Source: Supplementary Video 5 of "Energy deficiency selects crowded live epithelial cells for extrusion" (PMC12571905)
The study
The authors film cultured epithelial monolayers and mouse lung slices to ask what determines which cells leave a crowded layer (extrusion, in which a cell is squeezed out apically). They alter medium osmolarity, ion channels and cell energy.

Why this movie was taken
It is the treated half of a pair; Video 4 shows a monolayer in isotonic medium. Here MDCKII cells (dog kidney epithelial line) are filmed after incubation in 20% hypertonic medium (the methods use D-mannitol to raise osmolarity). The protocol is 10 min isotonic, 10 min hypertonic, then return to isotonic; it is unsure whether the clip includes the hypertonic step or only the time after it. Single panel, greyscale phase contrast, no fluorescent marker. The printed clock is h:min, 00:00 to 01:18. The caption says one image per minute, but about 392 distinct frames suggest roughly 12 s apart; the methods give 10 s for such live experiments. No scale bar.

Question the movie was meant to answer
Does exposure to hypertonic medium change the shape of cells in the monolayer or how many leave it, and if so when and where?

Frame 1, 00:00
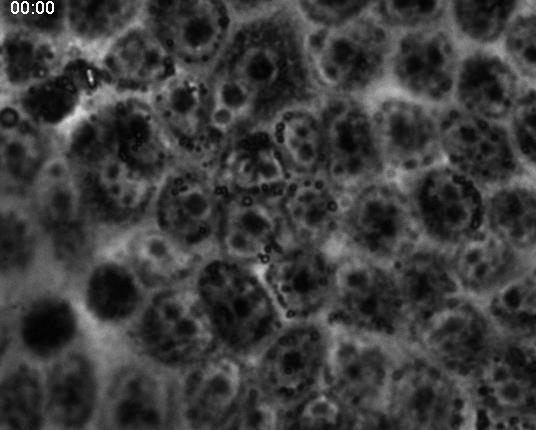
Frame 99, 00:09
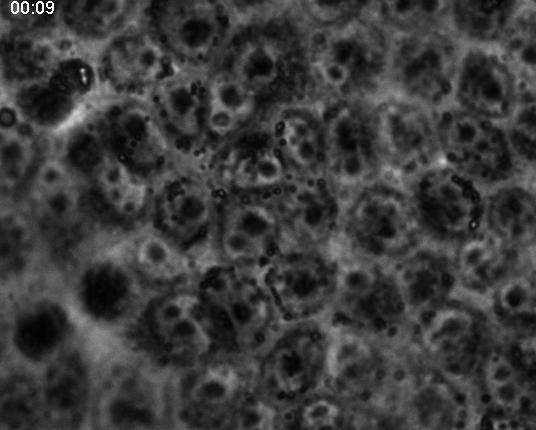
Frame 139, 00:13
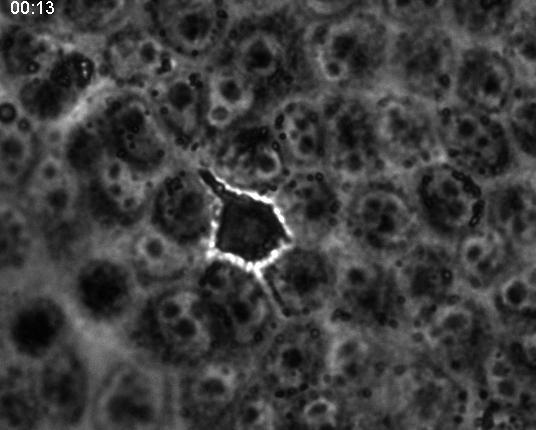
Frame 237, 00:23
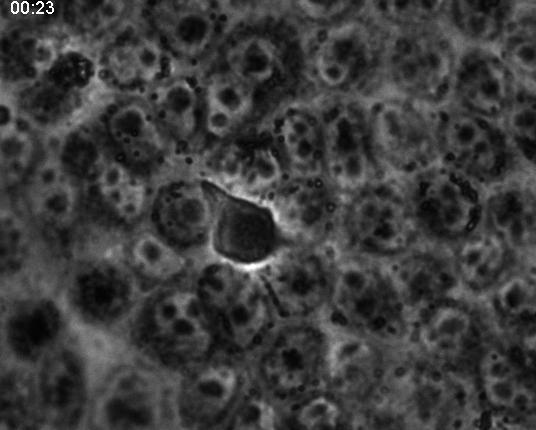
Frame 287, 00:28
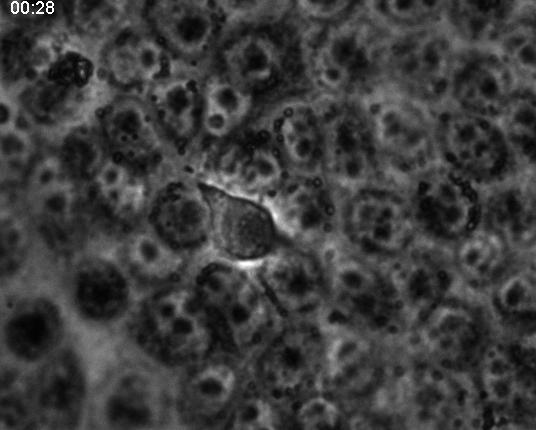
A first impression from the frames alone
Cells that looked dense at the start and then recovered are among those that collapse later. Frames: the cell that lightened most obviously in the first nine minutes sits where the fourth cell collapses at 00:58. The two round cells start very dark, pale over about an hour, then turn dark together at 01:08. The second cell to collapse also contains a dense region at 00:00 that lightens before 00:45. The notes treat early recovery and late collapse as separate events. Inference: initial shrinkage may leave a memory, such as ion depletion, weakened junctions or spent energy, so a cell that regained volume remains primed for a second, committed collapse. Counter-evidence: the first cell was not obviously dense at the start, and the dense, granule-rimmed cell at the right never collapses. The early paling could also be post-mitotic spreading in the round pair, or partly focus.

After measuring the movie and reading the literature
Early paling does not foretell which cells collapse
In one film of kidney cells after a sugar-alcohol shock, a few dark cells pale and later collapse, but only 2 of the 14 cells that paled most in the first ten minutes collapsed, about what chance would give (8 of 53).

The test that matters most, repeating the count in other hypertonic fields with a volume dye and a pre-shock baseline, cannot be run here: there is one such movie. What follows concerns 53 cells in one field.

After a hypertonic shock, cells lose water and then regain it. The reader asked whether cells that looked dense and recovered are primed to collapse later. The individual sightings are mostly right: 4 of 4 named cells pale and then darken. The cell below the first extruding one goes from 33 to 43 in nine minutes and collapses near frame 583. The second to collapse pales slowly, 19 to about 40, and drops to 17 at frame ~453. The lower-left pair brightens two- to fourfold before darkening at frames ~685-691, although one member first became darker.

The link fails when every marked cell is counted. Paling separates 8 collapsers from 45 others barely better than chance, AUC 0.52 to 0.61, none significant. Of the 14 strongest early palers, 2 collapse, against 8 of 53 overall. A very dark upper-left cell pales by 26 grey levels and stays. The first cell to collapse did not pale. Dark patches in the isotonic movie gain nearly as much after mean drift is removed, about 2.6 versus 2.9 grey levels.

Some results lean the other way. All AUCs exceed 0.5, c5 and c4 are early palers, and three of the four darkest cells collapse. Initial darkness gives AUC 0.68, p=0.105, and an incomplete list gave p=0.046. With 8 collapsers, a modest effect of initial density is not excluded; brightness and sharpness also drift late in the movie.

The cause of the paling is untested. The pair looks like sisters settling after division, as MDCK daughters do after rounding (PMC4696517), but no division is filmed.

The nearest work is the source: cells losing about 20% of volume extrude and those losing about 11% stay. In review the authors called the late shrinkage surprising and suggested low-energy cells struggle to recover, which is nearly the reverse of recovery followed by priming. Figs. 2 and 3 and Extended Data Figs. 1, 4 and 5 were not viewed.

What remains is one pair that darkened within roughly half a minute to a minute, with bright points at the shared border. Coupled sisters, one incompletely divided cell, or coincidence could each explain it.

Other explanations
1. Recovery memory primes a second collapse (about 10%). For: 4 of 4 named cells pale first; c5 also pales early. Against: paling AUC 0.52-0.61, all p>0.3; c1 did not pale; the dark upper-left cell, n12, n40 and n46 pale and stay.
2. Initial density or shrinkage alone predicts collapse (about 20%). For: AUC 0.68, three of the four darkest collapse; source Fig. 1l reports greater volume loss in extruded cells. Against: p=0.105, AUC 0.58 without the pair; the fourth darkest never collapses.
3. Focus or contrast drift produces most of the paling (about 10%). For: sharpness and late brightness rise, the corner is blurred, isotonic dark patches pale too. Against: the pair pales two- to fourfold and changes spacing. No focus series exists.
4. Spread from neighbours sets the order (separate question). For: c3 and c4 are close to earlier collapses (ranks 3 of 51 and 6 of 50). Against: c2, c5, pA and c8 rank 17, 35, 34 and 42.

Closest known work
PMC12571905 (source, opened in passages): nearest. Same: amount of shock-induced shrinkage is related to extrusion. Differs: authors propose failed recovery of low-energy cells, not recovery followed by priming. What the finding would add is the recovery-memory link, and that is what the measurements do not support.
PMC4696517 (opened in passages): MDCK cells round up to divide and daughters return to confinement; no osmotic shock or extrusion of daughters.
PMC13621968 (opened in passages): starvation extrudes DNA-damaged MDCK cells; no osmotic history found in the passages.
PMC6224566 (abstract only): Src-transformed cells extrude with cytokinetic machinery in zebrafish.
PMC6303304 (abstract only): sister-cell correlations under a drug in non-adherent cells.

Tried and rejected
Initial darkness looked significant in the first list (AUC 0.72, p=0.046; darkness at frame ~99 AUC 0.73, p=0.038), lost without the pair (0.63 and 0.65) and in the enlarged list (0.68, p=0.105), which added the dark upper-left cell and four others and used tighter ROIs. Several tests were run without multiplicity correction. Paling over three windows, with the pair as two, one or none: all null. Neighbour order: no general rule. The ROIs register visible paling (pA +16, c2 +15), so they are not blind, but power is low. The first draft of this report gave c2-c3 as six minutes apart (it is about three), quoted the pair's lag without its shallow drop, and called frame brightness stable for an hour (it rises after about 48 min); all corrected. Seven literature searches returned nothing on recovery memory before extrusion or sister co-extrusion; they cover titles and abstracts only.

